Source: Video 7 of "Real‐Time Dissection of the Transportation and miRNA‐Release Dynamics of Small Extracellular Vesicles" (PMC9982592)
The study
The authors label small extracellular vesicles from human oral cancer cells (CAL27) with quantum dots and track single vesicles in living human umbilical vein endothelial cells (HUVECs) to study how vesicles and their cargo behave inside recipient cells.

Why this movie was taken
To follow a vesicle's membrane and its miRNA cargo separately, alongside acidic compartments, in a live cell with no acidification inhibitor. Red: quantum dots (QD 705) on the vesicle membrane. Blue: Alexa Fluor 405-labelled miR-126, loaded into the vesicles by electroporation. Green: LysoTracker, marking acidic endosomes. Overlap of red and green looks yellow to orange; overlap of all three looks white. Single merged panel, spinning-disk confocal, close-up view. A white circle is drawn around one object. No clock or scale bar is visible in the frames checked; the frame interval for this movie is not stated.

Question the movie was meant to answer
How do the vesicle membrane, miRNA and acidic endosome signals relate to one another in position and intensity over time?

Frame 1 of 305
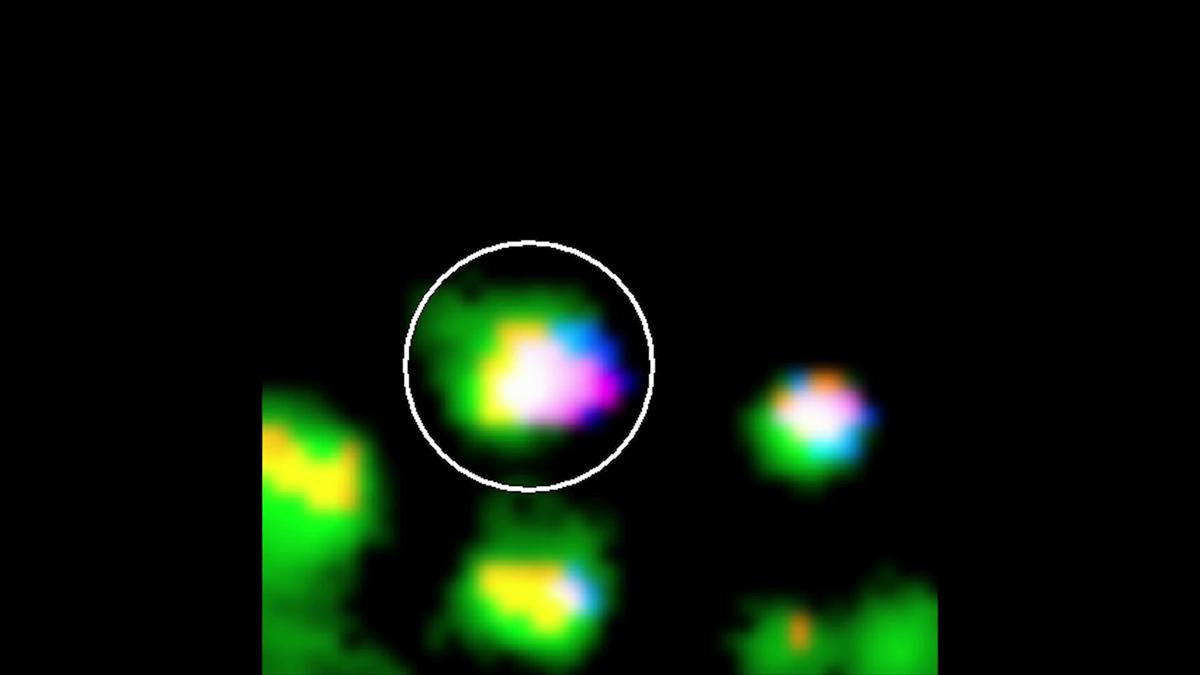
The HUVEC has already taken up the tumour-cell vesicles and holds them in acidic endosomes. In the circled object, quantum dots on vesicle membrane, miR-126 and LysoTracker overlap in one core, surrounded mainly on one side by a wider LysoTracker-positive area. Endothelial cells generally internalise such vesicles by endocytosis. V-ATPase pumps then acidify the endosome as it matures toward a lysosome, and LysoTracker accumulates there because it becomes protonated and trapped. Cargo can act on the recipient's mRNAs only if it escapes to the cytosol, perhaps when vesicle and endosome membranes fuse; otherwise it is likely to be degraded or recycled.

The neighbouring compartments differ in content: one also carries all three signals, one has abundant vesicle membrane with only a small miRNA patch at its edge, and others have membrane label with no visible miRNA, or little of either. Some may have lost their cargo already, or received poorly loaded vesicles.

The miRNA extends past the LysoTracker signal on the same side in several objects, so channel misregistration or sequential capture could explain the offset; it is not evidence of escape. Pixel overlap also cannot prove that the miRNA is still inside a vesicle. The test is whether miRNA separates from, or fades independently of, membrane and acid signals.

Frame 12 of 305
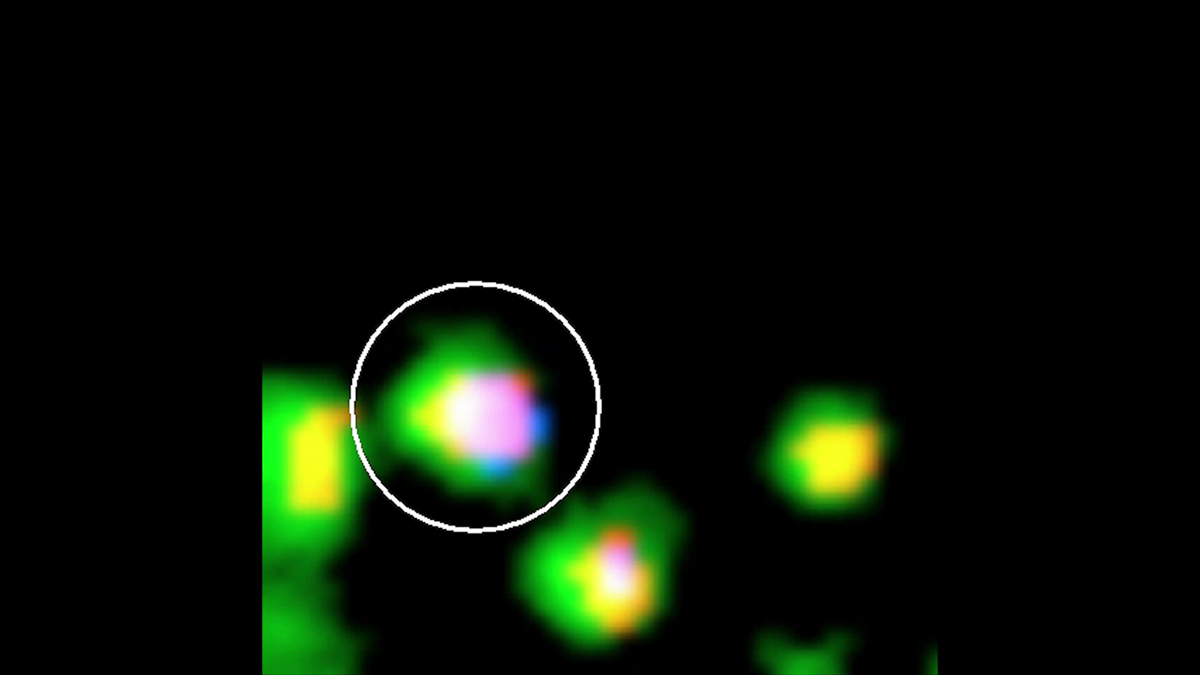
The HUVEC is moving these endosomes as separate carriers. The circled one edges toward its larger neighbour while the compartment below it shifts the opposite way, so the two are not one fused organelle. Short microtubule runs or cytoplasmic jostling probably drive this.

In the circled endosome, miR-126 extends well past the vesicle membrane and acid signals for much of the interval, but by now it has largely returned to the membrane-rich core. This reversal argues against escape to the cytosol. The cargo may be shifting inside the endosome, or sequential channel capture of a moving object may create the offset.

In the small, isolated endosome, miR-126 shrinks early from a broad core to a flickering edge patch and is now undetectable, while quantum dots and LysoTracker persist. Cargo degradation or release could explain this, but so could bleaching below the display threshold or focus. Loss of acidity is not evident, and its miRNA may yet reappear.

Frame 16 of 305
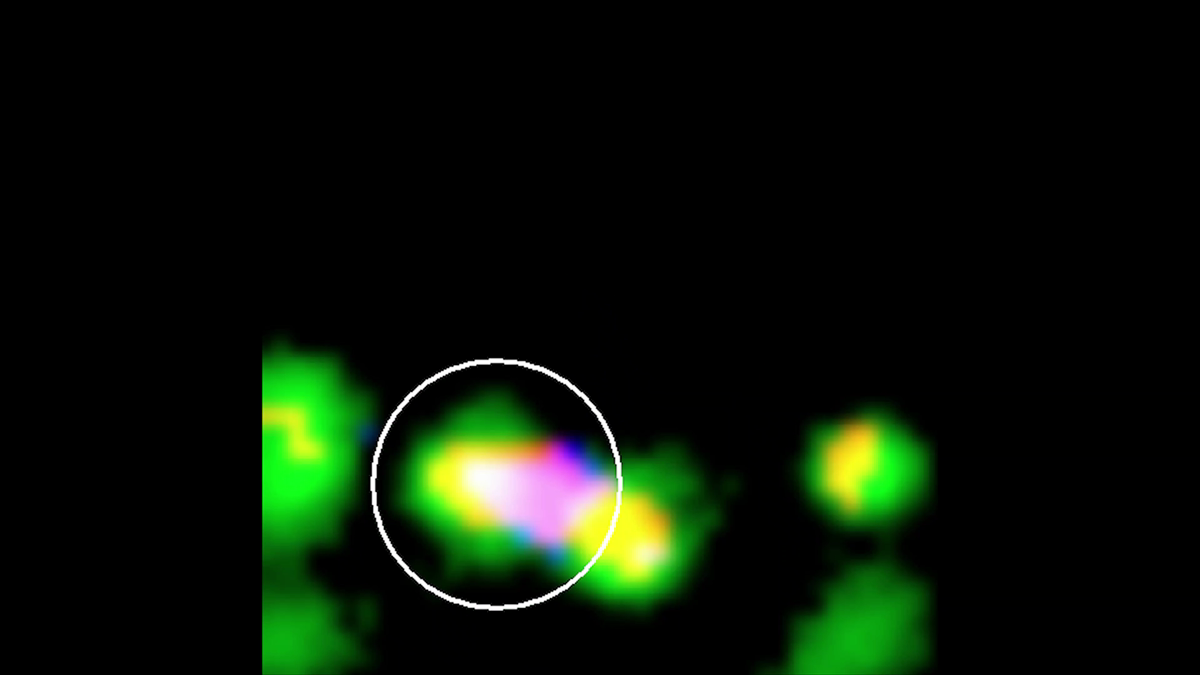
The circled endosome reverses course, leaving its larger neighbour and closing on the compartment below. Their LysoTracker-positive margins touch first, and by now quantum-dot signal also bridges them. This suggests docking, perhaps the start of the "kiss-and-run" or full fusion by which late endosomes and lysosomes are known to exchange content. Two cores remain recognisable, however, and the neighbour's small miR-126 spot stays on its far side, so mixing is not shown. Two organelles closer than the resolution limit would look the same.

In the circled endosome, miR-126 again protrudes far beyond the membrane and acid signals, then mostly overlaps quantum dots once more as the membrane label stretches toward the neighbour. This second excursion and return further weakens escape as an explanation.

The isolated endosome's miR-126 flickers back twice as a tiny speck before vanishing again, so its earlier disappearance was not complete loss; the signal hovers near the display threshold. Its LysoTracker persists, so it remains acidic.

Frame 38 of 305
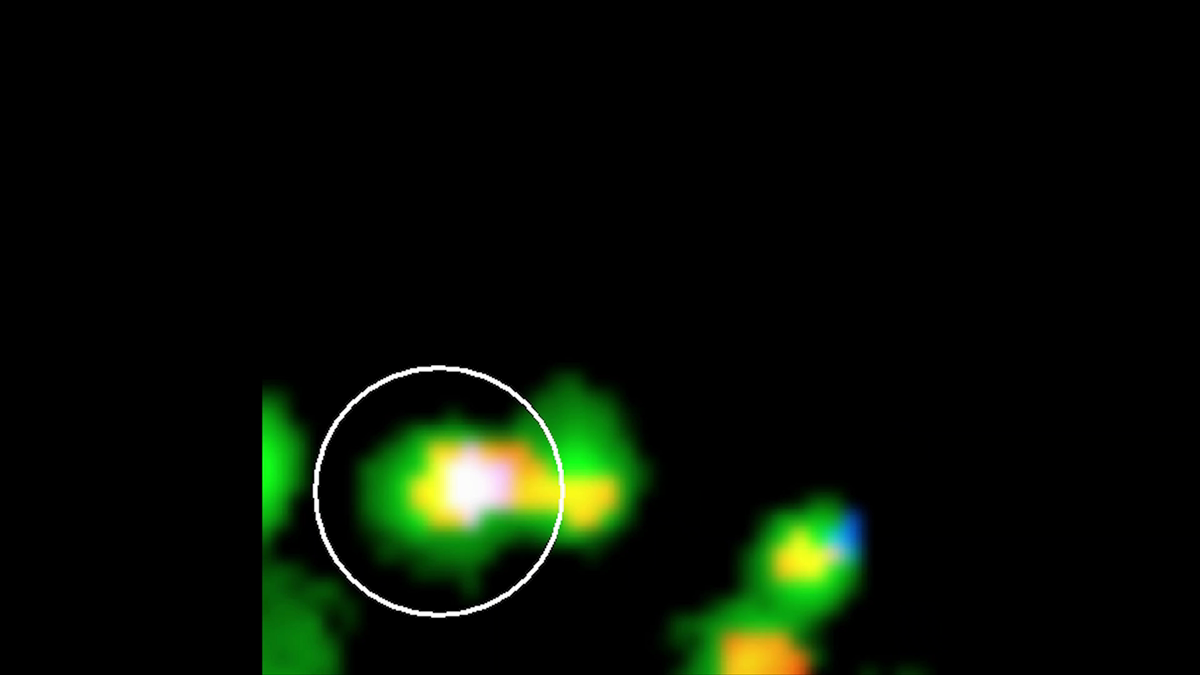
The circled endosome and its neighbour now behave as a loosely tethered pair. They travel together while the neighbour swings around the contact site, and their vesicle-membrane cores join, part and rejoin. This fits repeated docking or "kiss-and-run" better than full fusion, although limited resolution could also create the bridge.

In the circled endosome, miR-126 leans into the contact zone or spans the gap through much of the interval, then returns to the membrane-rich core, where it overlaps quantum dots and LysoTracker. The neighbour shows miR-126 patches in about ten frames up to frame 31 and none now. It already carried some before contact, so transfer is unproven. Meanwhile the circled endosome's miR-126 roughly halves, and almost vanishes for one frame, while quantum dots and LysoTracker largely hold. Bleaching, degradation or dispersal of cargo could cause this decline. Neither organelle shows lasting loss of acidity.

The formerly isolated endosome, if it is the same object, moves late and abruptly to the acidic compartment below, probably on microtubules. Its miR-126 reappears at one edge, again arguing against complete loss. The compartment below now shows abundant quantum dots, but had shown patches before contact, so focus or movement into view could explain the gain without membrane transfer.

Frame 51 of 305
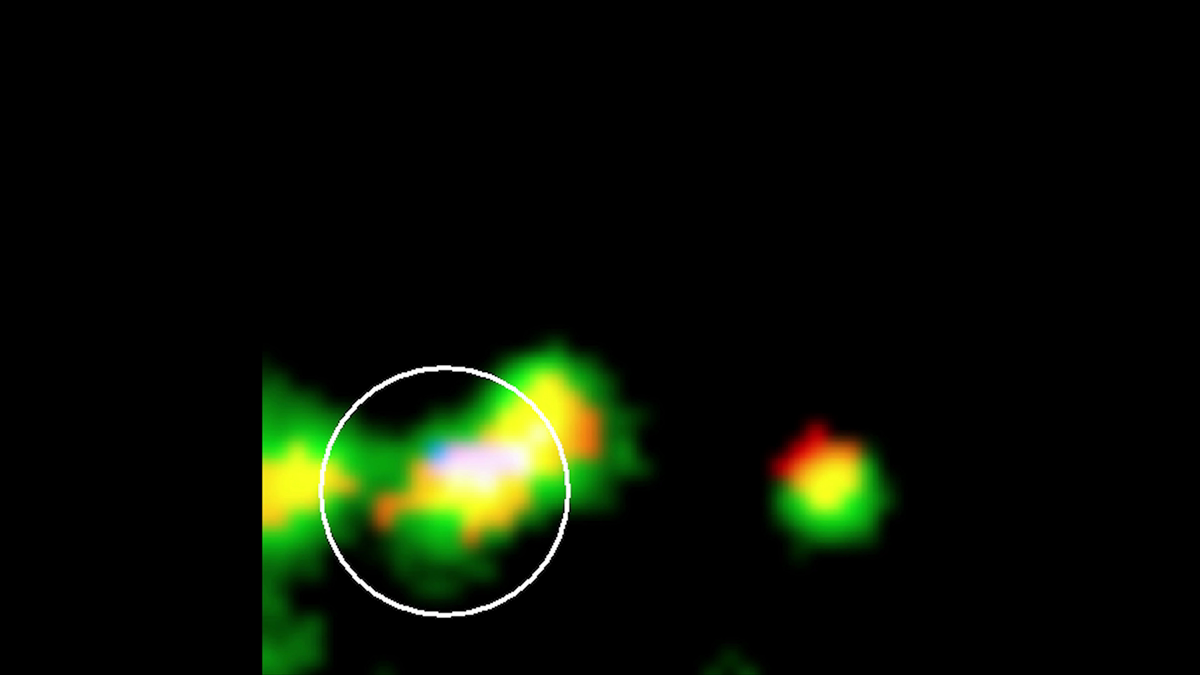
The paired endosomes are now held more tightly: their quantum-dot cores stay bridged throughout, which strengthens the case for stable docking or partial fusion. Two lobes persist, however, and miR-126 remains mostly on the circled side. It almost disappears early on, then returns strongly, ruling out permanent loss at that point; focus or detection flicker is likelier. By now it forms a band leaning toward the neighbour, but clear transfer is still not shown. Another acidic compartment gains visible vesicle membrane, and its LysoTracker margin reaches the pair from the opposite side, perhaps the start of a second contact.

The small endosome stays linked to the compartment below by a narrowing LysoTracker-positive neck, then separates abruptly, consistent with transient tethering followed by motor-driven transport. It leaves still acidic and rich in quantum dots. Its miR-126 appears intermittently at different edges and is now absent, so its loss remains unproven. Membrane label briefly projects beyond the acid signal, but rapid movement between channel exposures could cause this.

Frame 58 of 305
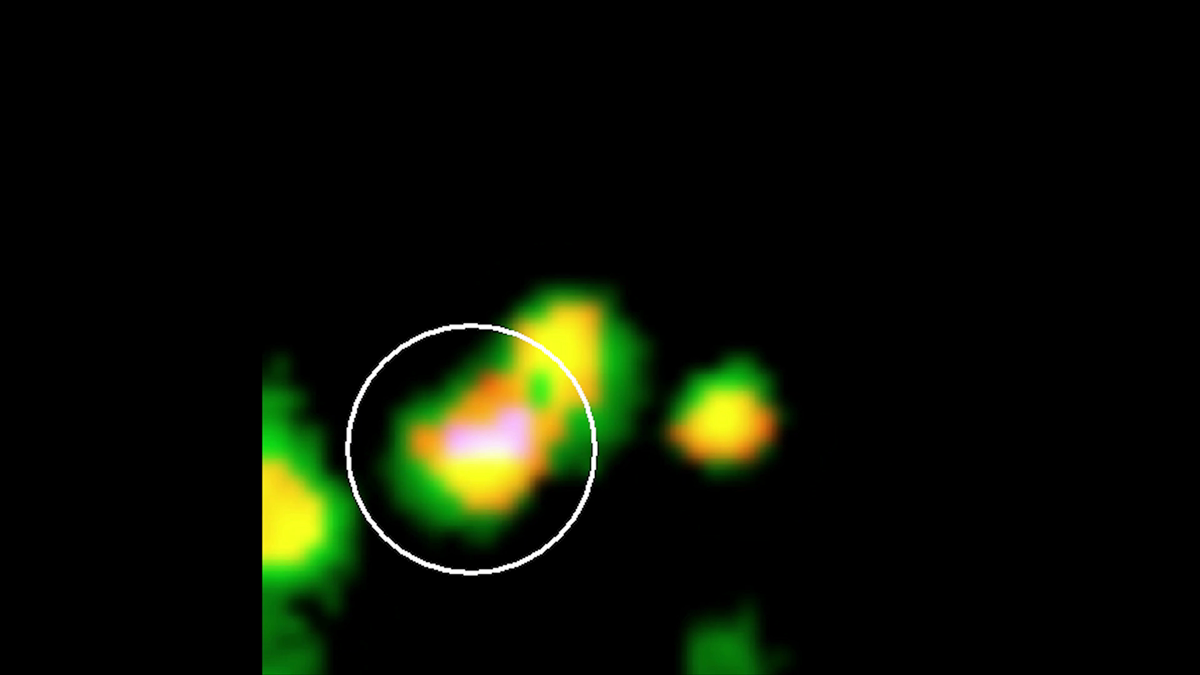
The contact with the third acidic compartment was brief: its LysoTracker margin stays joined to the circled endosome for a few frames, then parts, with no visible miR-126 passing across. This fits transient tethering, or mere crowding, rather than fusion. The original pair stays connected and moves as a unit, but a LysoTracker-positive gap with little quantum-dot signal now interrupts part of the membrane bridge. Two distinct cores still argue against complete mixing.

In the circled endosome, miR-126 shrinks to a small spot, swings toward the side away from the neighbour, then broadens again over the membrane-rich core. It does not progress into the neighbour, so the earlier lean was not the start of visible transfer.

The small endosome pauses, then runs toward the pair, probably motor-driven along a microtubule. Its projecting membrane label is gone within one frame, supporting a motion artefact. It remains acidic and quantum-dot-rich, with no detectable miR-126 throughout.

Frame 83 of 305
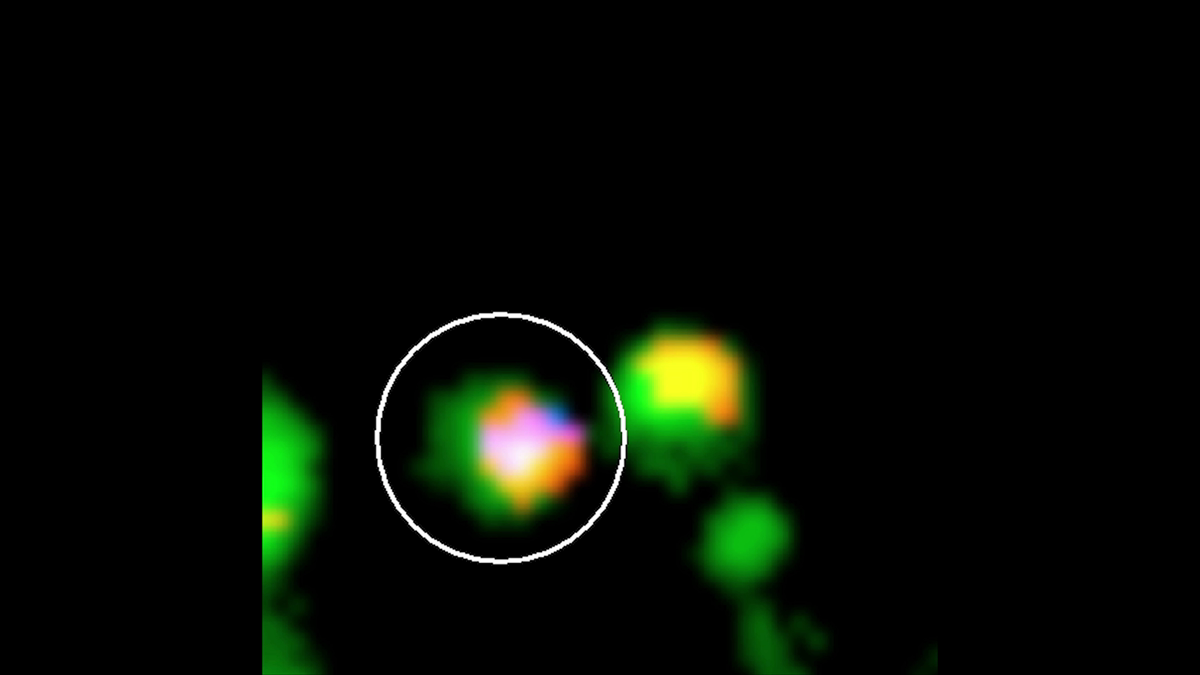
The paired endosomes now come apart. The vesicle-membrane bridge persists at first, then thins to a neck and disappears; LysoTracker-positive margins remain in contact slightly longer before a clear gap opens. The pair therefore had not fully and permanently fused. Undocking from a tether or a reversible "kiss-and-run" fits, though crowding remains possible.

In the circled endosome, miR-126 reaches into the bridge early, then swings away and projects beyond both other signals before returning to the quantum-dot-rich core. It is strong there after separation, while the departing neighbour shows none. Lasting transfer is thus not detectable, and the reversible projection again fails to show cytosolic escape. LysoTracker persists, so lasting loss of acidity is not evident either.

The small endosome nears the pair, then retreats as its quantum-dot area shrinks. A round compartment near its last position now carries LysoTracker alone. It may be a different acidic organelle moving in; if it is the same one, blinking, focus or loss of membrane label could explain the change.

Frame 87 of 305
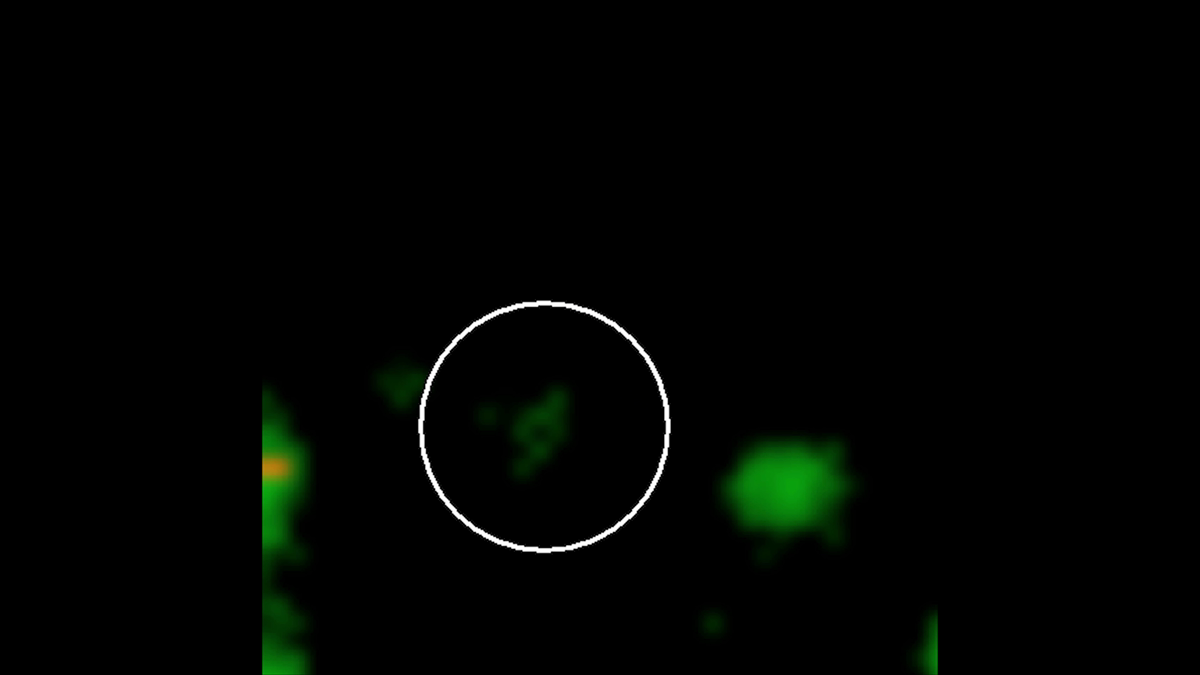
The endosomes probably slip out of the focal plane together, rather than each losing its contents. For two frames the circled endosome still holds quantum dots, miR-126 and LysoTracker, with miR-126 again leaning past the acid signal toward the separated neighbour. Then, within a single frame, its quantum dots vanish and LysoTracker dims, leaving a compact miR-126 spot; by now that spot is gone too and only a trace of LysoTracker remains.

Taken alone, this could look like membrane loss, then cargo release and loss of acidity. But the neighbour loses most and then all of its visible quantum dots in the same frames, and the compartment below almost disappears. Separate organelles are unlikely to rupture or neutralise in step, and different focal depths between channels could explain why miR-126 outlasts the membrane label. The test is whether all three signals return together.

Just before the dimming, the compartment below shows a quantum-dot patch, so its earlier LysoTracker-only appearance was not proof of lasting membrane loss.

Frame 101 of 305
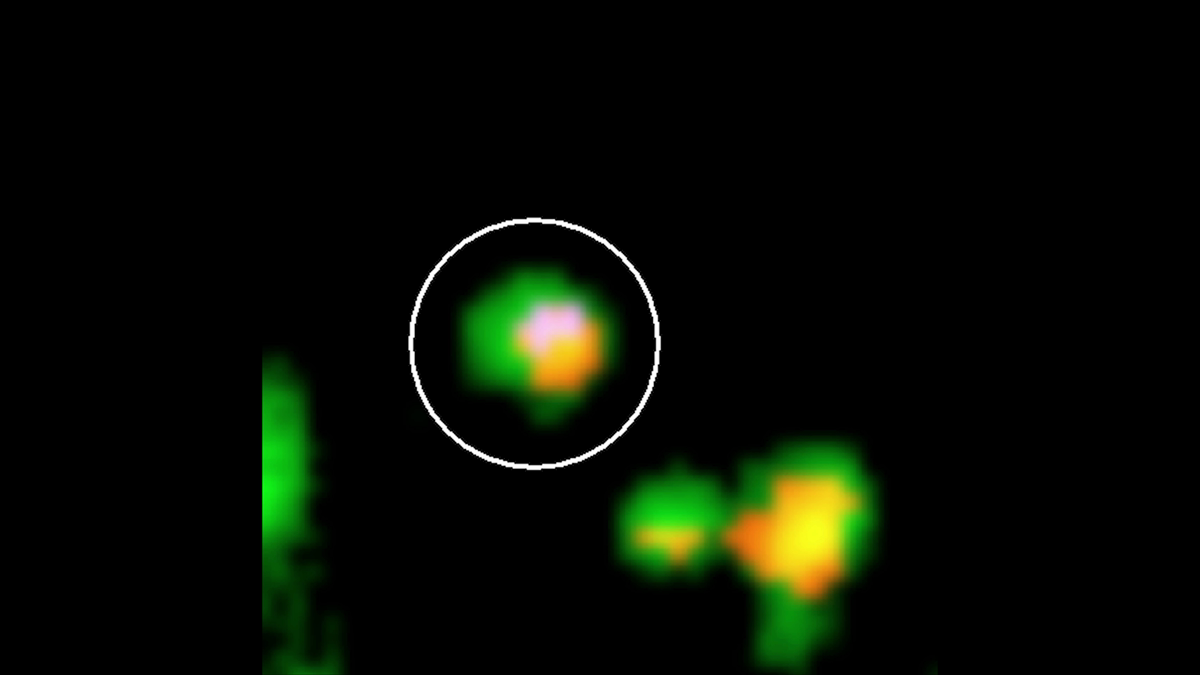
The circled endosome had not lost its contents: quantum dots and LysoTracker return in the very next frame, as do signals in its neighbour, and miR-126 follows one frame later. This rapid shared recovery supports the focus-loss explanation and weakens rupture or neutralisation. The one-frame lag suggests that the miRNA channel samples a slightly different depth or sits nearer its detection limit.

At first miR-126 again projects beyond the vesicle membrane and acid signals toward the neighbours. The endosome then shifts abruptly away from them, probably by motor-driven transport, and miR-126 falls back over the quantum-dot-rich core, within the LysoTracker-positive area. A fixed channel offset alone would not disappear this way; endosome rotation, cargo shifting inside it, or focal-depth differences could explain it. Either way, the cargo still shows no lasting separation from membrane in an acidic endosome.

Nearby, a quantum-dot bridge links two acidic compartments, then breaks as they part. By now a membrane-rich compartment sits beside one with only a thin membrane patch. Exchange is possible, but regrouping between frames makes their identities uncertain, and neither shows miR-126.

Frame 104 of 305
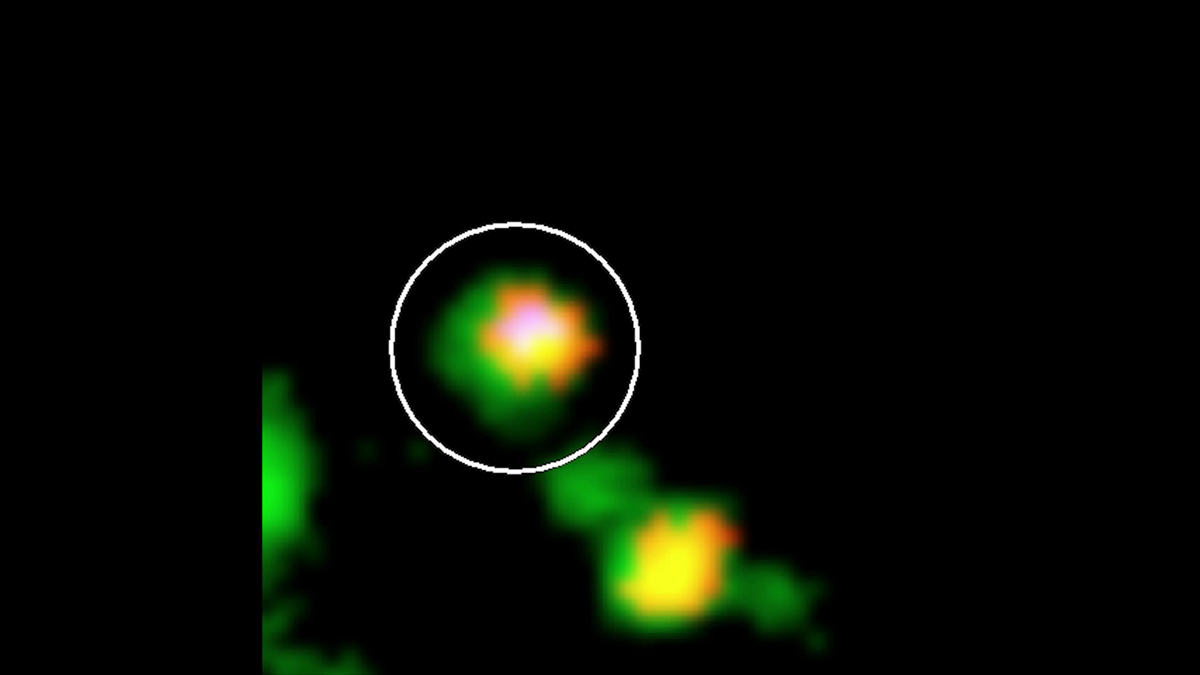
The circled endosome keeps its miR-126 inside the acidic compartment while membrane and cargo signals rearrange within it. One edge of the miRNA briefly clears the quantum-dot signal but stays within LysoTracker; the miRNA then lies toward the opposite side of the core and finally sits largely surrounded by vesicle membrane. Tumbling of the endosome, or movement of vesicles in its lumen, would explain this better than escape. Changes between channel exposures could also contribute.

Two neighbouring acidic compartments make contact, and quantum-dot signal stretches from the membrane-rich one across the other. One frame later that signal has pulled back into a single compact core, and the smaller partner, if it is the same organelle, shows LysoTracker alone, now dimmer. Membrane material could have passed to the larger compartment during a transient fusion, but focus loss or swapped identities remain plausible. The dim compartment now moves close to the circled endosome without visible joining, and no miR-126 appears in any neighbour.

